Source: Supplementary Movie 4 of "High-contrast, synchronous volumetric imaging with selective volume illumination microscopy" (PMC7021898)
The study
The authors combine light-field microscopy, which records a whole volume in one snapshot, with illumination limited to the volume of interest, and test it on several live samples.

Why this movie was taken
It is part of the test on the beating heart of an intact, live zebrafish larva, 5 days post fertilization, anaesthetised and embedded in agarose. Tg(kdrl:eGFP) labels the endocardium (shown white); Tg(gata1:dsRed) labels blood cells (red), heterozygous so that fewer cells fluoresce. Single panel, 3D rendering in a box. The two colours were recorded one after the other at 90 volumes per second, then aligned in time by computer; white is absent from the last frame, and the paper does not say why. Lines are manually tracked paths of representative blood cells, coloured by speed (0.03 to 4 mm/s); they are analysis overlays, as are the circular voids marking tracked cells. Imaged volume about 250 × 150 × 150 µm. The clock runs from 0.000 to 1.791 s. Scale bar 50 µm. Grid-like reconstruction artifacts can occur.

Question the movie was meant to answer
How do the heart wall and individual blood cells move in 3D over time?

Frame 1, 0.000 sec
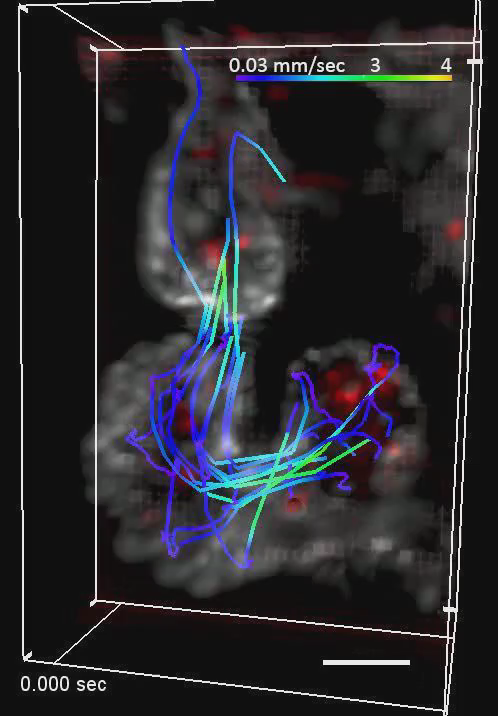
This is the pump of a 5-day-old zebrafish, a two-chambered heart in series with an elastic outlet. Blood normally enters the atrium, crosses the atrioventricular canal into the ventricle, then passes the outflow valve into the bulbus arteriosus, which stretches to absorb each pulse before the ventral aorta. Muscle does the squeezing, but kdrl:eGFP shows only the endocardium and vascular endothelium lining the lumen, so wall motion is read from that lining. gata1:dsRed marks a subset of the blood cells, which act as flow tracers.

The anatomy fits a pear-shaped bulbus tapering toward the aorta, a narrow neck below it, the large ventricle, and the atrium beside it. The tracks, which summarise the sequence rather than this instant, link atrium to ventricle to bulbus. They run fastest through the two constrictions, as expected when the same flow passes a smaller opening, and are slow and tortuous inside the atrium.

Now the ventricular lumen is narrow and holds few labelled cells, some lie at the base of a broad bulbus, and most gather in the atrium. The ventricle has therefore probably just ejected while the atrium refills. One frame cannot establish the phase, and the two signals were matched computationally. The test is whether chamber contractions and cell surges alternate.

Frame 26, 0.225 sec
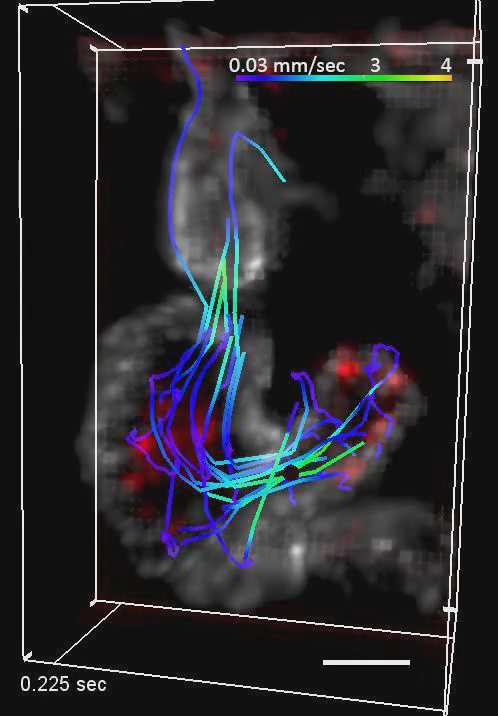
The heart passed from atrial filling through ventricular relaxation to atrial contraction. For roughly the first 0.15 s the atrium enlarged and gathered more labelled cells. The ventricular lumen widened over the same period, and from about 0.14 s labelled cells crossed the canal: one tracked cell was in the ventricular recess by 0.162 s, while the atrial lining was still wide. The relaxing ventricle thus seems to draw in some blood before the atrium squeezes, unless the separately recorded signals are slightly misaligned.

Atrial emptying then came late and fast. The endocardial lining was still distended at 0.189 s, but by 0.225 s it has drawn inward, more labelled cells have spread through the ventricle, and a tracked cell sits in the atrioventricular canal. Atrial muscle is now pushing blood into a slack chamber.

The bulbus was broad at the start, with cells at its base, suggesting that the ventricle had just ejected. It then narrowed gradually and lost most of its labelled cells, as expected if its stretched wall recoils and keeps blood moving toward the aorta during ventricular filling. A closed outflow valve would prevent backflow, but its leaflets are not resolved.

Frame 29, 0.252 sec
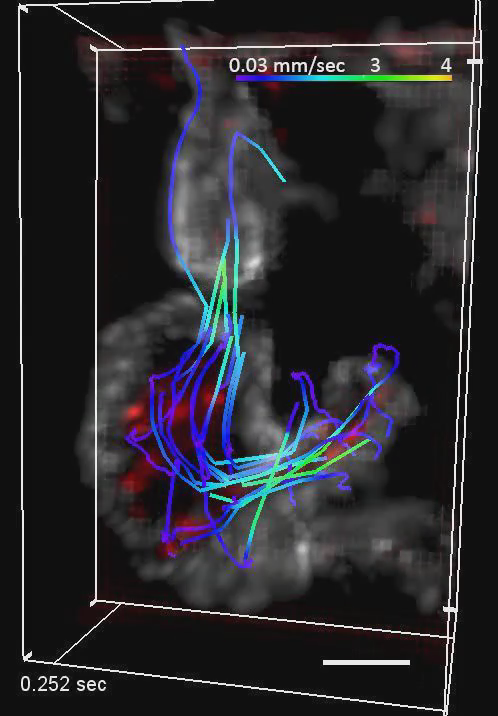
Atrial systole is nearing completion and is filling the ventricle. As the atrial lining closes further around its lumen, labelled cells leave the wall of the atrium, bunch together at its far end, and by 0.252 s have largely cleared it. The stragglers sit near the atrioventricular canal. Markers of tracked cells appear in the canal and then at the ventricular inlet, in step with the fast track segments there, so the squeeze probably turns pressure into a brief jet through the narrow opening.

Once past the canal, cells spread along the ventricle's outer curvature and into its recess beside the inlet, where the tracks slow as the lumen widens. The ventricle's outline barely changes, so it is still relaxed. In zebrafish hearts, slow conduction through the canal delays ventricular activation, which would give the atrium this time to empty.

The bulbus gains no clear labelled cells, so ejection has not begun.

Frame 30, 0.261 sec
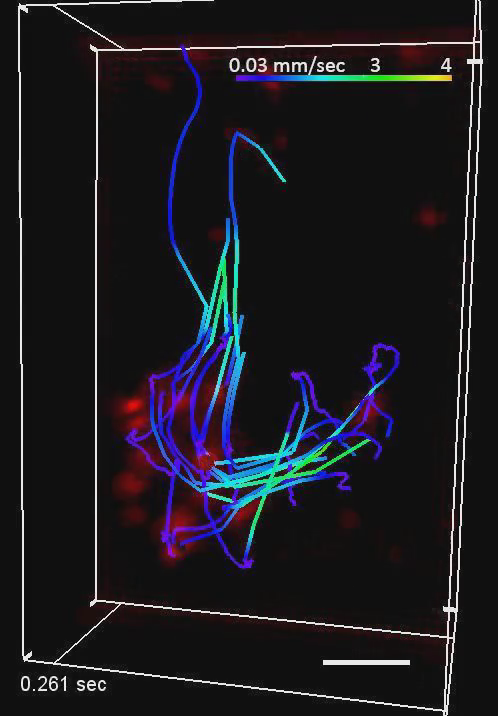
The ventricle holds its newly received blood: filling is slowing and ejection has not visibly begun. Labelled cells still line the outer curvature and the recess beside the inlet, and the brightest ones at the curvature barely shift over 9 ms. A cell moving at 3 mm/s would travel about 27 µm in that time, so these cells have lost most of the inlet jet's speed, probably because the flow spreads as it enters the wide lumen. A tracked cell lies just inside the ventricle, while the last cluster near the atrial end of the canal has thinned, leaving mainly one cell in the atrium, as expected late in atrial emptying.

The bulbus shows no clear new arrivals; the faint cell near its base was already there. The endocardial signal is missing from this frame, so wall position cannot be judged, and its loss is not a tissue change. The alternation test is therefore half met: atrial contraction matches ventricular filling, but this interval does not show the ventricular squeeze that should follow.

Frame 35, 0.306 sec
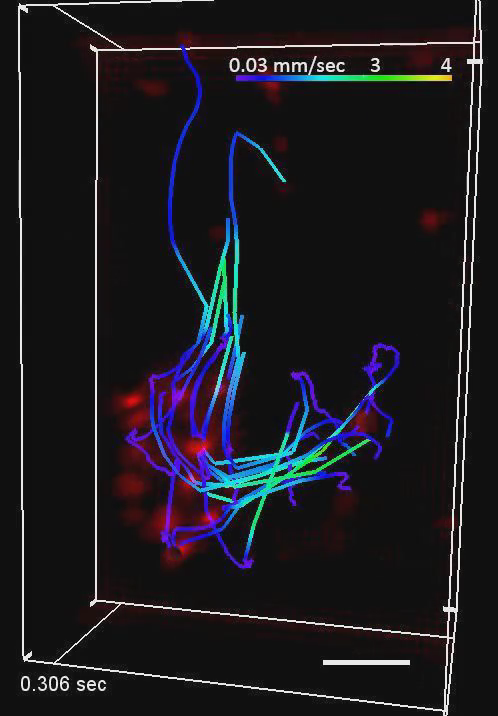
The heart reaches the turnaround between atrial emptying and atrial refilling, while the ventricle holds its blood. One labelled atrial cell moves toward the canal until about 0.28 s, and by 0.306 s has drifted some 11 µm back into the atrium. The atrium was therefore still squeezing slightly after 0.261 s and has probably begun to relax; a little backflow or wall motion carrying the cell could look the same without the endocardial signal.

In the ventricle, the last incoming cells settle near the inlet and in the recess by about 0.270 s, then barely move. This pause fits conduction delay, which the zebrafish canal is known to impose [PMC8558220], or early contraction with both valves shut, but wall and valves cannot be seen.

No labelled cells surge into the bulbus, so ejection has not begun. Beyond it, a faint cell seems to round the bend of the outlet track and advance about 23 µm, at roughly 0.7 mm/s at first and then more slowly. Elastic recoil probably sustains this outflow between ventricular beats.

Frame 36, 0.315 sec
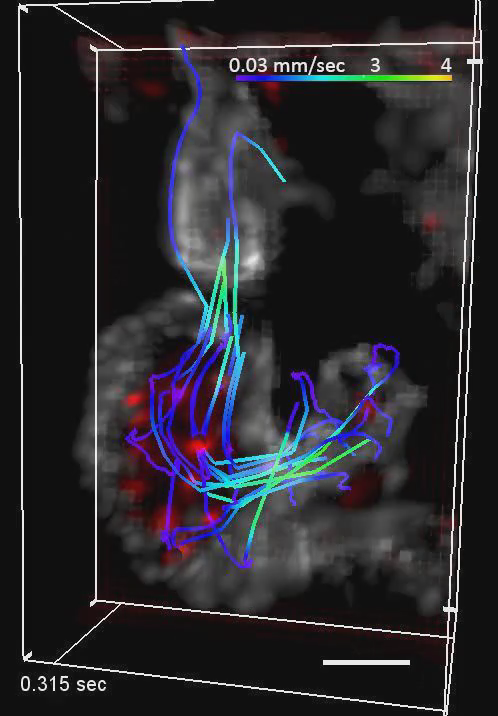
The ventricle is full and on the verge of ejecting, while the atrium has emptied and started to reopen. With the endocardial signal back (an imaging change, not a tissue one), the ventricular lining encloses a wide lumen full of labelled cells. The atrial lining is still a small ring, but it now surrounds a clear lumen, whereas at 0.252 s it was almost closed, so the atrial wall has begun to relax. This also supports the earlier reading, made without the wall, that atrial systole had transferred blood into a relaxed ventricle.

Since 0.306 s the brightest ventricular cells have barely moved. One faint cell below the outlet may advance about 5 µm toward it, too little to count as ejection. No labelled cells occupy the narrow neck, and the bulbus holds only its earlier faint cell, so the outflow valve is probably still shut.

The atrial cell drifts about 6 µm farther from the canal, and labelled signal strengthens at the atrium's lower edge. Both fit early relaxation drawing in venous blood.

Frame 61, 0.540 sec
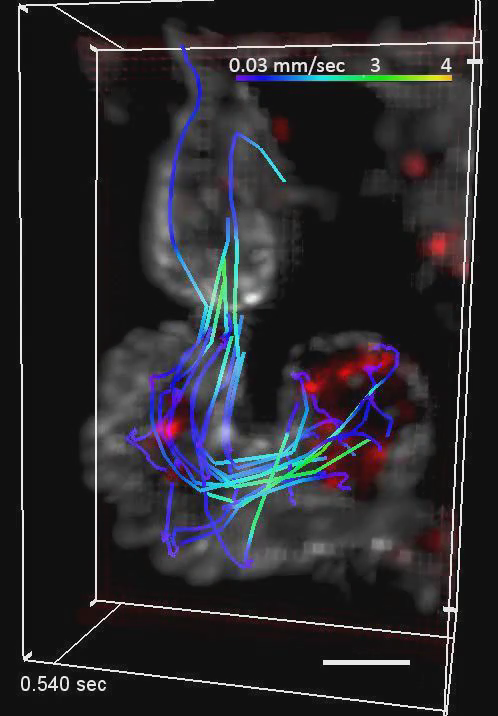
The ventricle has ejected while the atrium refilled, supplying the missing half of the alternation test. Ventricular cells start to move at about 0.34 s, the lining draws inward until about 0.43 s, and most labelled cells leave. Cells appear at the bulbus base by 0.351 s, reach mid-bulbus by 0.387 s and approach its outlet by 0.432 s. Few are caught in the neck, as expected for a fast jet through a narrow opening.

The bulbus widens as blood enters, probably storing part of the stroke in its elastic wall. Its base also moves about 15 µm toward the ventricle by 0.414 s, probably pulled by the shortening muscle.

The atrium expands in two steps. Its lower wall moves outward during ejection, and its upper wall lifts only from about 0.50 s, when the bulbus base starts to move back. Venous pressure probably drives the filling, perhaps helped at first by the tug of the contracting ventricle.

One bright cell, apparently the same throughout, stays in the ventricle, so emptying is incomplete. It moves toward the outlet by 0.504 s, then about 7 µm back by 0.540 s. By then the bulbus base has withdrawn some 9 µm and the ventricular lumen has begun to widen, so ejection is over and the ventricle is relaxing.

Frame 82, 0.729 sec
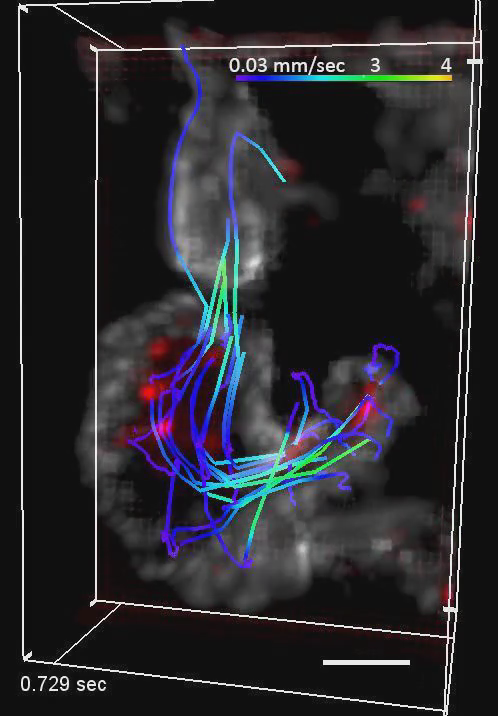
The heart completes a second round of ventricular filling, in two stages. First the ventricle relaxes. The bulbus base finishes withdrawing by about 0.62 s and the ventricular lumen regains roughly a third of its lost area while the atrium is still enlarging. Labelled cells gather at the canal by about 0.60 s, and several are inside the ventricle by 0.630–0.666 s while the atrial lining is wide. Relaxation probably lowers ventricular pressure enough to draw blood in passively. The lining shows this order by itself, so a mismatch between the two recordings cannot fully explain it.

Atrial systole then makes the larger transfer, in line with other work on 5-day larvae, where atrial contraction is the main determinant of filling [PMC8771564]. The atrial lining collapses mostly between 0.675 and 0.72 s and is a small ring by 0.729 s, with a few cells left as the ventricular lumen widens and fills with them.

The bulbus narrows without a clear new surge of labelled cells, fitting elastic recoil.

Since about 0.48 s the lining has matched the previous beat at every phase more closely than two successive volumes match each other, so a single recorded wall cycle is probably being replayed. The cells differ between beats, and their clearance from the atrium, by 0.252 s and again just after 0.729 s, gives a beat of roughly 0.48 s, about 125 per minute.

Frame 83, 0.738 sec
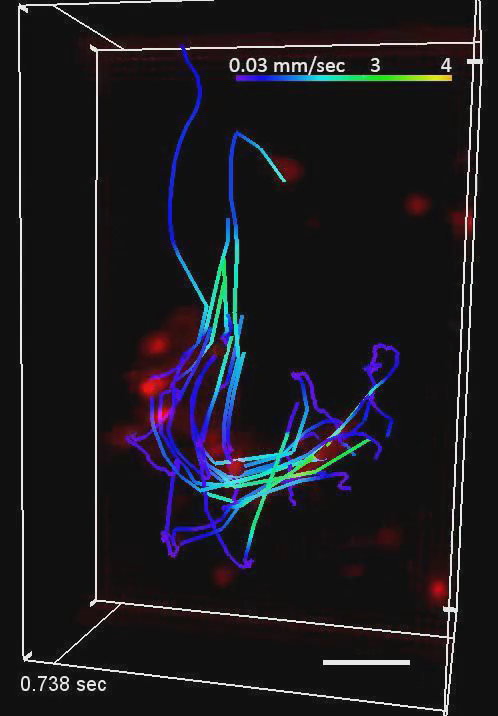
Atrial systole is still driving its last blood through the atrioventricular canal. The labelled cells left in the atrium clear its interior and appear near the canal, while a tracked cell passes from the canal to the ventricular inlet. Each moved about 23 µm since the previous distinct volume, about 12 ms earlier, or roughly 2 mm/s in projection. This is a middle value on the tracked speed scale and fits a jet through a narrow opening.

The three bright cells along the ventricle's outer curvature hardly move, so the jet has probably spread and slowed before reaching that wall. The bulbus gains no labelled cells, so ejection has not begun.

The endocardial signal is missing here, so wall motion cannot be judged, and cells that now look clearer outside the chambers need not be new arrivals. One beat earlier, at 0.261 s, the heart was in a similar state: atrium nearly cleared, curvature cells almost still, bulbus without new arrivals. As the labelled cells are different ones, this supports a repeatable cycle.

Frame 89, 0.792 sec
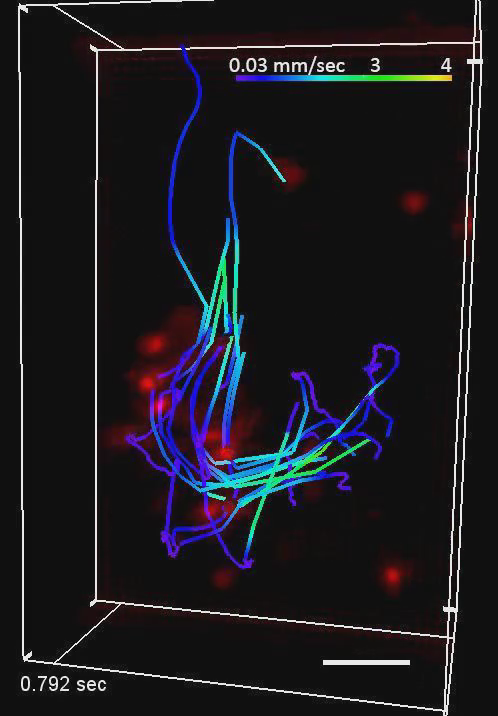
The last atrial blood finishes entering the ventricle, and the heart then pauses, loaded but not ejecting. By 0.756 s the labelled cells have left the atrioventricular canal, and signal has appeared inside the ventricular inlet and in the recess below it. From about 0.765 s these cells hold nearly still, while those on the outer curvature shift only a few micrometres and no new cells enter the bulbus. The pause probably reflects conduction delay, or early tension building behind closed valves; without the endocardial signal, neither wall nor valves can be judged. The same hold came about 0.48 s earlier, so ejection should follow shortly.

Outside the tracked chambers on the venous side, a bright cell travels some 19 µm toward the heart in 54 ms, roughly 0.35 mm/s, and moves while the ventricular cells stand still. It is probably venous blood approaching the emptied atrium, which would support early atrial relaxation, though the vessel is not visible.

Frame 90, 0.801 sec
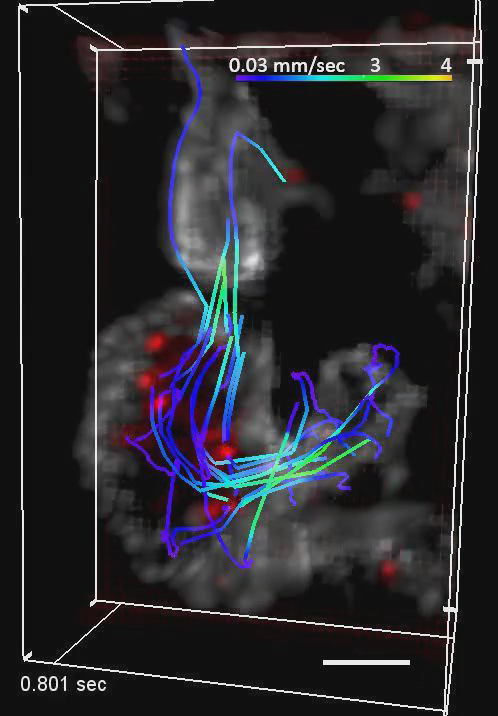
The ventricle is full and still waiting to eject, beside an emptied atrium. The restored endocardial signal shows a wide ventricular lumen holding the labelled cells and an atrial lining reduced to a small ring around a clear lumen. Cells at the outer curvature, inlet and recess hardly move. The bulbus is narrow, its base drawn back from the ventricle, and no labelled cells lie in the neck, so its wall has probably recoiled and the outflow valve is probably shut. The lining is practically the same picture as at 0.315 s, as expected if one wall cycle is replayed, so it cannot independently confirm this beat. The cells can: full ventricle, empty atrium and no cells in the neck recur about 0.48 s later with different labelled cells.

The bright venous-side cell advances another 3 µm or so toward the heart, probably at 0.2–0.3 mm/s. It overlies a kdrl-positive band leading to the heart, so a likely vessel is now visible, though overlap in depth remains possible. Venous return therefore probably continues while the ventricle holds.

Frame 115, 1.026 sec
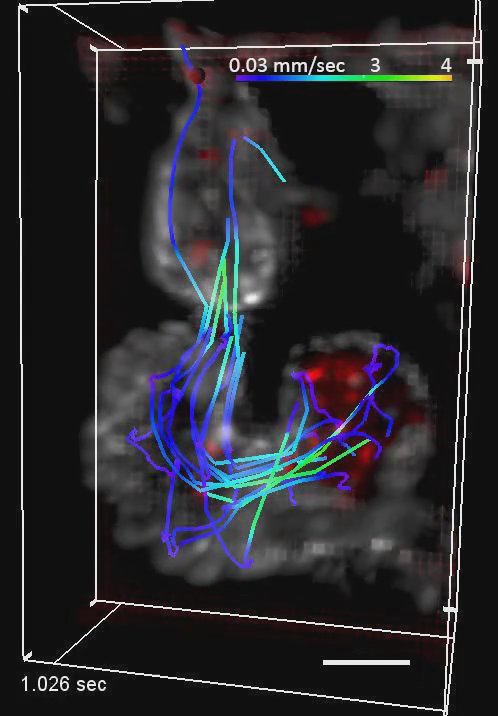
The heart runs its second complete ventricular ejection, so the expected alternation repeats in the labelled cells. Those in the ventricle start toward the outlet at about 0.83 s, reach the bulbus base by 0.855 s and mid-bulbus by 0.873 s, and have mostly left by 0.918 s; by 1.026 s the ventricle is nearly clear of them. Cell motion began at about 0.34 s in the previous beat, which gives a beat of about 0.49 s.

The bulbus probably absorbs the jet. One tracked cell crosses it at a fairly steady 0.6 mm/s from about 0.91 s and nears the aorta by 1.026 s, whereas another lingers near the base, perhaps in recirculating flow. The bulbus broadens and its base descends about 15 µm. By 1.026 s it has narrowed only slightly, but its base has already moved back some 9 µm, so the ventricle has begun to relax.

The atrium widens first during ejection, between about 0.82 and 0.92 s, and again from about 0.98 s, and it keeps gaining cells. These wall movements match the previous beat at every phase, as a replayed wall cycle would, so the cells are the independent evidence here. No surge enters the ventricle yet, as expected if the atrioventricular valve is shut.

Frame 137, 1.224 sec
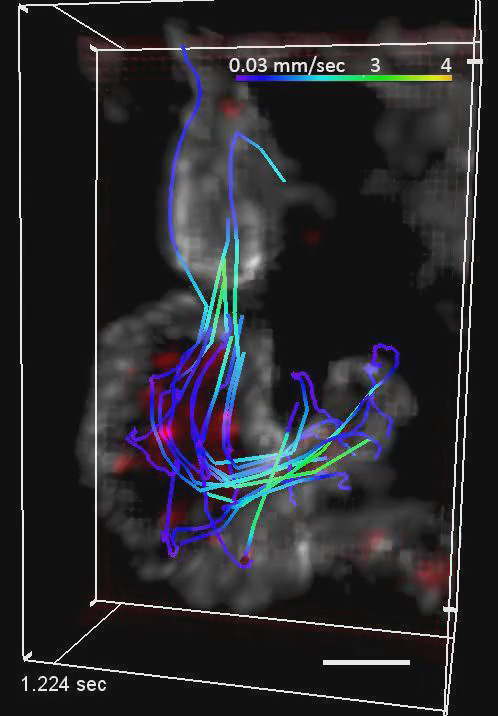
The heart repeats its filling sequence a third time, relaxation first and atrial contraction second. Labelled cells enter the ventricle by 1.125 s while the atrial lining is still wide, which supports the earlier passive phase. Active transfer follows: the atrium shrinks from about 1.16 s, collapses mostly after 1.188 s, and by 1.224 s is a small ring cleared of cells. One tracked cell shows the jet, travelling from the canal to the ventricular recess, some 50 µm in under 50 ms. Most of that, about 36 µm, falls between two successive volumes, a brief burst near 3 mm/s, and the cell then nearly stops.

The bulbus narrows as its base completes its withdrawal, and one labelled cell, apparently the same throughout, moves some 45 µm from mid-bulbus toward the aorta at about 0.45 mm/s, then almost stops after about 1.16 s. No ejection is under way, so elastic recoil probably drives this outflow.

On the venous side, a bright cell approaches at roughly 0.3 mm/s until 1.125 s, then slows to about 0.1 mm/s by 1.188 s. Rising atrial pressure probably opposes venous return, although the cell's identity between frames is uncertain.

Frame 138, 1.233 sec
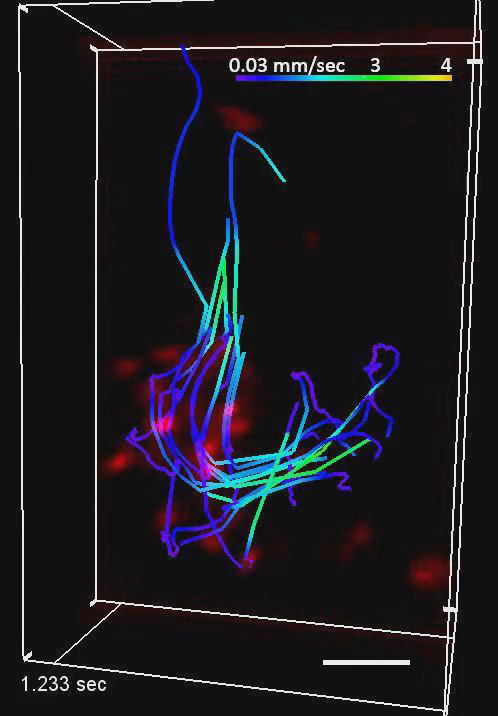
The last atrial blood settles into the ventricle, and the heart passes from filling toward its pre-ejection hold. The endocardial signal is missing here, so wall motion and valves cannot be judged, and a cell at the ventricle's outer edge that now looks clearer was probably masked before. No labelled cell remains in the canal or atrium, while signal at the ventricular inlet strengthens, perhaps the last arrivals.

The cells inside the ventricle shift by only about 1–3 µm, and the tracked cell in the recess hardly moves, so most of the filling jet's momentum is gone and no cell enters the neck. The labelled cell in the distal bulbus, nearly still before, shifts about 8 µm toward the bend of the outlet track, so outflow may be continuing, though the loss of the masking endothelial signal exaggerates such a step.

The nearer venous-side cell advances about 3 µm toward the heart, the slow pace it had already, so venous return has not clearly quickened. The state resembles 0.756 s, one 0.48 s beat earlier.

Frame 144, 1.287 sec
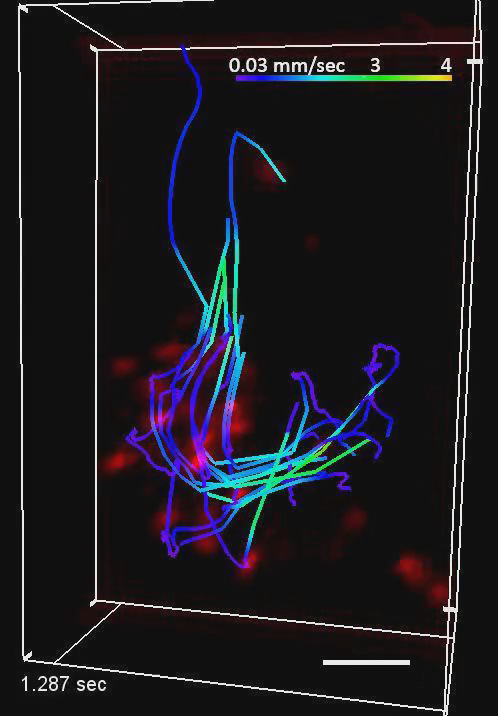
The ventricle holds its blood in the pre-ejection pause while blood moves slowly toward the emptied atrium and onward beyond the bulbus. A labelled cell appears at the ventricular end of the canal by 1.251 s and then stays there; cells along the curvature and in the recess shift only a few micrometres, and none enters the neck. Conduction delay or early tension behind shut valves would explain this, but neither wall nor valves can be seen.

Beyond the bulbus, the labelled cell rounds the outlet bend and advances about 23 µm, fastest near 1.26 s at roughly 0.7 mm/s, then slows. Stored pressure in the bulbus probably still drives outflow, at about the pace seen around 0.28 s, two beats earlier.

Two venous-side cells each approach the heart by 5–7 µm, below 0.2 mm/s, and another follows by 1.278 s. Blood is therefore still returning, probably as the atrium relaxes. Ejection should be imminent.

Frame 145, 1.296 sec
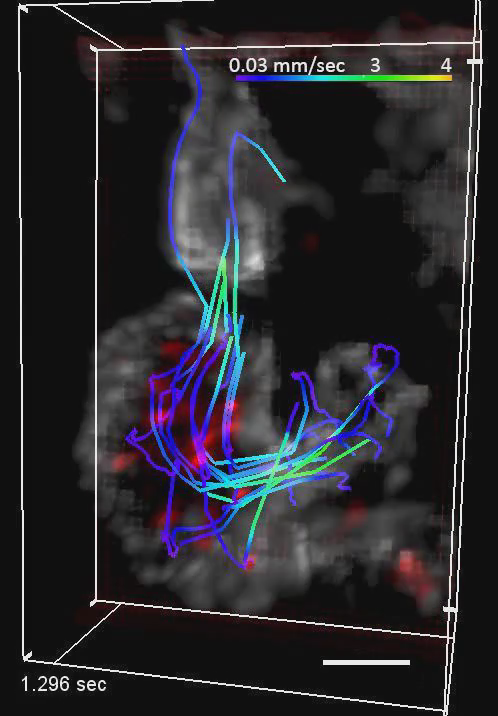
The ventricle is full and still holding its blood, beside an emptied atrium. The restored endocardial signal shows a wide ventricular lumen holding the labelled cells, an atrial lining reduced to a small ring, and a narrow bulbus with its base drawn back. The ventricular cells barely move and none occupies the neck, so ejection has not visibly begun.

The lining also clarifies the outflow: a short kdrl-positive branch leaves the side of the bulbus, near the end of the bent track. The cell that rounded this bend was therefore probably entering a side artery. It is now faint, probably masked by the endothelial signal, so its motion cannot be followed.

Of the venous-side cells over the kdrl-positive band, the nearer stays put and a second advances some 6 µm, though masking could shift its apparent centre. The lining has dropped out at the same phase in all three beats, and its successive beats match at every phase more closely than neighbouring volumes do. One recorded wall cycle is therefore almost certainly being replayed, and only the cells can show whether the beat is regular.

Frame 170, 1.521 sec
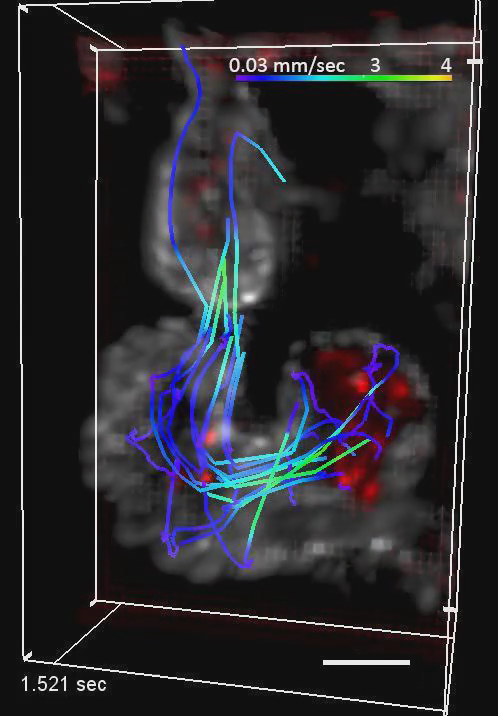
The heart runs its third ventricular ejection, and the atrium refills as the ventricle empties. Ventricular cells begin to move at about 1.31 s, when some already lie in the neck. They are inside the bulbus by about 1.35 s, and by 1.404 s few remain in the ventricle while several are spread along the bulbus. This start comes about 0.49 s after the previous one, so the cells keep the beat without relying on the wall. In the lining, which repeats the earlier cycle, the bulbus broadens and its base descends about 15 µm toward the ventricle, as expected if shortening muscle pulls it and its elastic wall stores part of the stroke.

The venous-side cluster thins as labelled signal appears along the path to the atrium and then inside it. These are probably the same blood cells, drawn in as the atrium relaxes, and the atrium keeps gaining cells until 1.521 s.

A cell remaining near the ventricular inlet moves about 11 µm toward the outlet by 1.485 s, then partly back, much like one two beats earlier. This suggests incomplete emptying and the start of relaxation, with no inlet surge yet.

